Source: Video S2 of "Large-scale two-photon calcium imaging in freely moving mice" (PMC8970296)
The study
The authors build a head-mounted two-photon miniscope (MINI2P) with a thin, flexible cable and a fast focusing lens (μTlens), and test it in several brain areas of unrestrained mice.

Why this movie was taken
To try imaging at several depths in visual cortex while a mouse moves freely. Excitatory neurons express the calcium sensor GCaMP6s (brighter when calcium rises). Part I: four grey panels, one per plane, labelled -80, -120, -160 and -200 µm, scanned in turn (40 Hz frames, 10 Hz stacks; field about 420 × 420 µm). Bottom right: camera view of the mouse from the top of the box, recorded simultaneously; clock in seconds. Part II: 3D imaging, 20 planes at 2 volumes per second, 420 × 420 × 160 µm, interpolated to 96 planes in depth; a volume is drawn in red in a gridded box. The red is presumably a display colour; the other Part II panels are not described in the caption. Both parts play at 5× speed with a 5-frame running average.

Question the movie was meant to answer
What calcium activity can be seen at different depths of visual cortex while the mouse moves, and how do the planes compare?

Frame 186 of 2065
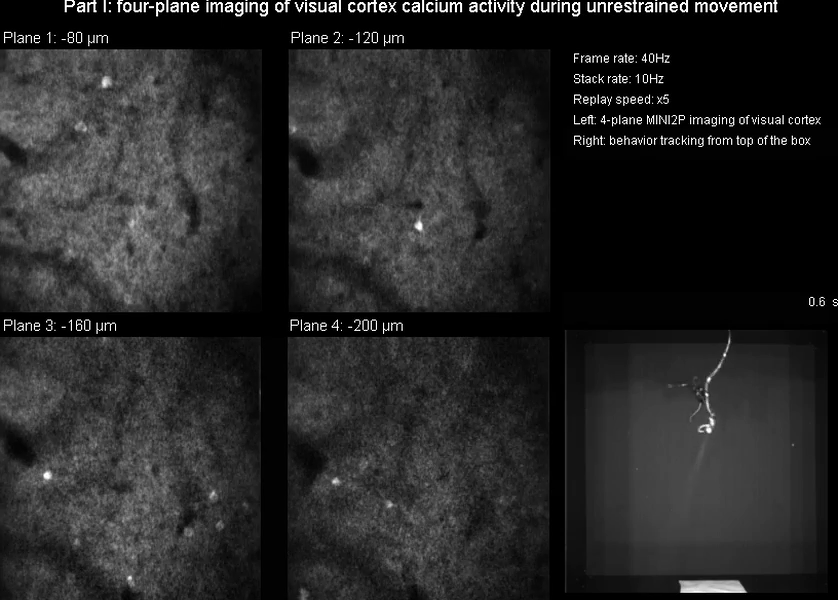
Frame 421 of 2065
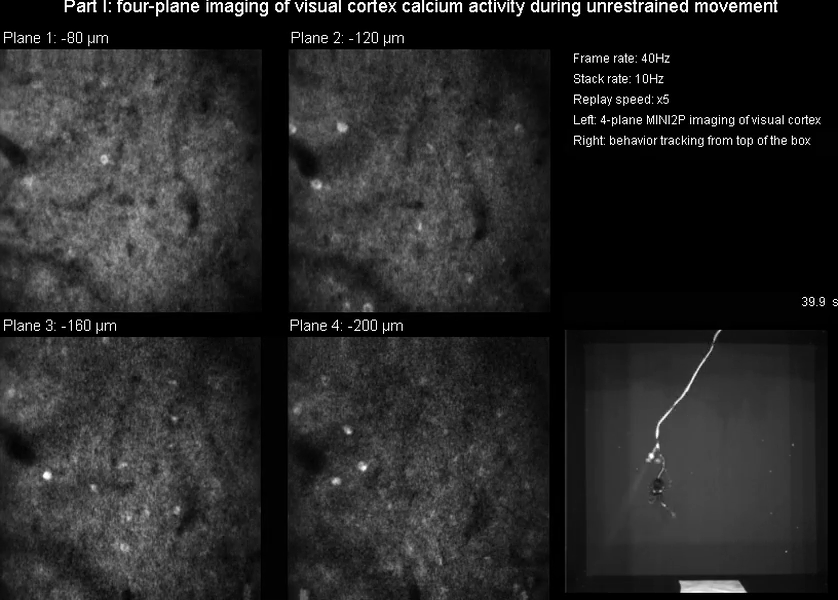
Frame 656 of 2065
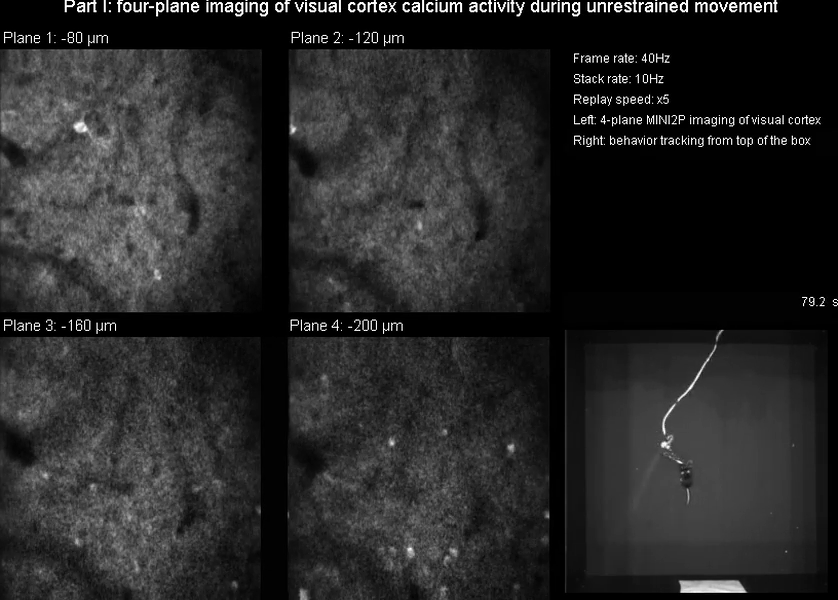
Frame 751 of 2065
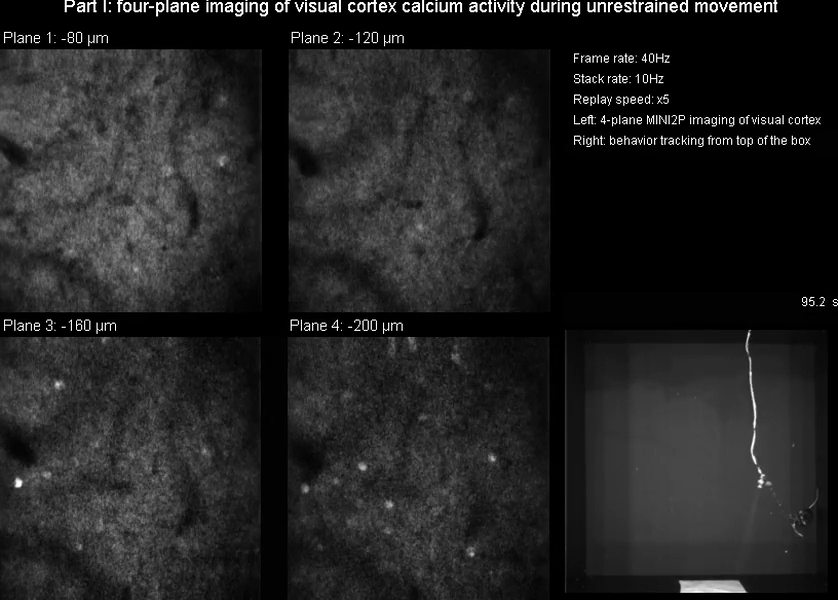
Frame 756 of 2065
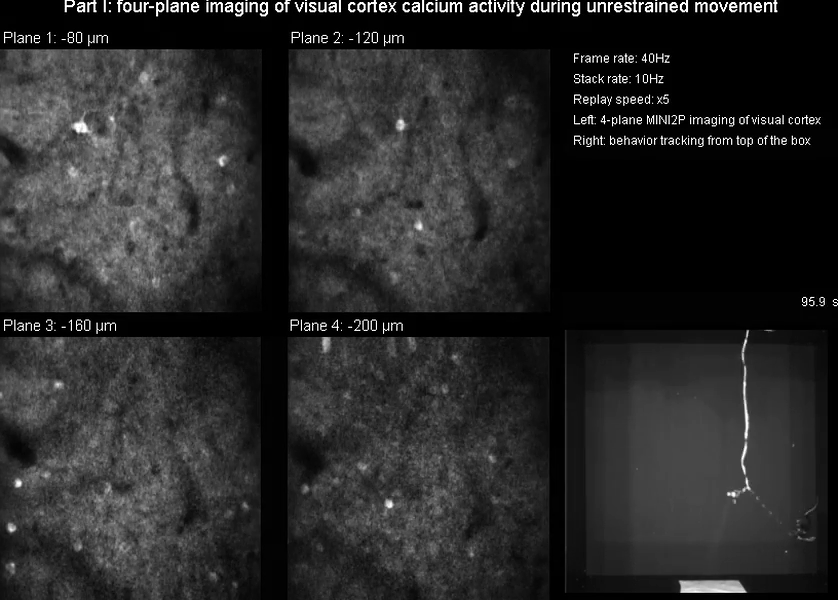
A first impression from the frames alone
Two of the most frequently active neurons seem to drop out after about 96 s while other cells become prominent. Seen in sampled frames: the -160 µm neuron beside the vessel is bright in most samples up to about 90 s and is not evident in the samples from 99 to 150 s. Its -200 µm partner behaves alike. The irregular -80 µm neuron, bright near 27, 45, 72, 79-82 and 96 s, is likewise not evident in later samples. A -120 µm neuron stays strong on both sides of this time. The change falls near the sharp glow jump and following trough. Inference: a slow change of the active population is possible, as is a small lasting axial shift, since the fine -80 µm shadows also changed near 96 s.

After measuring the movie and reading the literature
Neurons thought to go silent keep firing
Full brightness traces show that three mouse visual-cortex cell spots thought to drop out at about 96 seconds all fire again afterwards; the widely spaced still pictures mostly fell between their bursts, although one cell does become less active over time.

What could not be tested comes first: there is no z-stack, no measure of arousal or gaze, and the mouse's place changes with time, so the cause of any slow change in one cell stays open.

What is seen is clear. The first reader thought that three cell spots vanished after about 96 s. All three (3 of 3) fire again. The -160 um cell beside the vessel and its -200 um partner have four bursts each after 99 s, and the irregular -80 um cell has three. Crops show the same spots in the same places. Seven of eight late stills fell in pauses; the other, at 125.9 s, actually shows the vessel cell bright.

Some measurements speak against a simple 'no change'. The vessel cell is active less of the time, 0.78 falling to 0.38, with shorter bursts (9.3 to 4.9 s) and lower mean peaks (1.84 to 1.37), although the burst rate is nearly kept and one late burst reaches 2.01. A neighbouring edge cell weakens too. The vessel cell's fall is gradual, best split at 65 s rather than 96 s, and it is the most extreme of 137 ROIs, so selection and normal fluctuation may suffice. This is inference.

Is there a population switch at 96 s? Of 128 ROIs active in the 45 s before, 14 are not active in the 45 s after; six other splits lose 8-17. Silencing 5% of ROIs by computer would raise this to 19, so the count is sensitive enough. New ROIs are few, 5, which may reflect that most had already appeared. An earlier shift-based test failed its positive control and is dropped.

An axial jump is not supported: baselines match across 96 s as in control intervals, and the deep-to-shallow brightness ratio of the pair stays 0.85 to 0.87. A few micrometres, or a slow drift over the whole movie, remain possible; baseline similarity does decline with time.

The partner is probably the same cell recorded twice: r 0.94-0.96, with an offset equal to that of the two planes. The paper reports such repeats, 4.4% at 40 um (Fig S3A), but its 15.4 um axial width leaves room for two cells.

The paper reports no dropout. The nearest opened work, apart from the source, links V1 changes to behavioural state (PMC9481246). Nothing new is established: the reported dropout comes from sparse sampling.

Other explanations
(1) Lasting axial shift at 96 s, about 3%. Against: baselines match across 96 s (planes 1-4: 0.983, 0.964, 0.961, 0.948) about as in control intervals; 20-30% neighbour blending lowers these visibly, e.g. plane 1 to 0.965-0.942. The deep/shallow brightness ratio of the pair is unchanged across it (0.85 then 0.87), and nine other pairs show no common direction. For: neighbour weight is slightly above control in planes 1 and 3 (0.023 vs 0; 0.033 vs 0.004), and no z-stack is available, so a few micrometres cannot be excluded. (2) Slow drift over the whole movie, about 10%: baseline similarity falls with time apart (first vs last window plane 1 0.943, plane 3 0.863), and the pair ratio falls 0.99 to 0.85 before 94 s; activity in the baseline could do the same. (3) Abrupt population change at 96 s, about 3%: losses ordinary, gains low. (4) True gradual change of one cell with behaviour or place, about 25% for the weakening: trace correlates -0.14 with motion energy and 0.02 with crude cable-end speed; place tuning and arousal untested. (5) Bleaching, under 3%: plane means do not decline, though the vessel cell's mean burst peak falls.

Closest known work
Nearest: PMC8970296 (opened), bursty visual-cortex traces and repeated cells across planes, same preparation; no dropout described. PMC9481246 (opened): changes in behavioural state alter similarity of mouse V1 population responses; head-fixed, repeated movies, no single-cell weakening tested. PMC8397766 (opened): GCaMP6s V1 drift across weeks; different timescale. PMC8397750 and PMC7318612 (search openings only, not opened): episodic V1 activity with gain changes, and z-motion correction. Left as new: nothing established; only one selected cell's gradual weakening over 150 s.

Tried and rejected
Registration call failed, redone. Median-normalised maps hid the often-active cell; raw traces used. Circular-shift population test rejected after it failed its positive control (6 of 137). Earlier wording 'unchanged burst size' rejected: mean size of active samples was steady (1.25 vs 1.17), but mean burst peak and duration fall. Motion energy and cable speed do not explain the trace. Not possible here: z-stack comparison, gaze, arousal, reliable place tuning. Searches found no matching case.

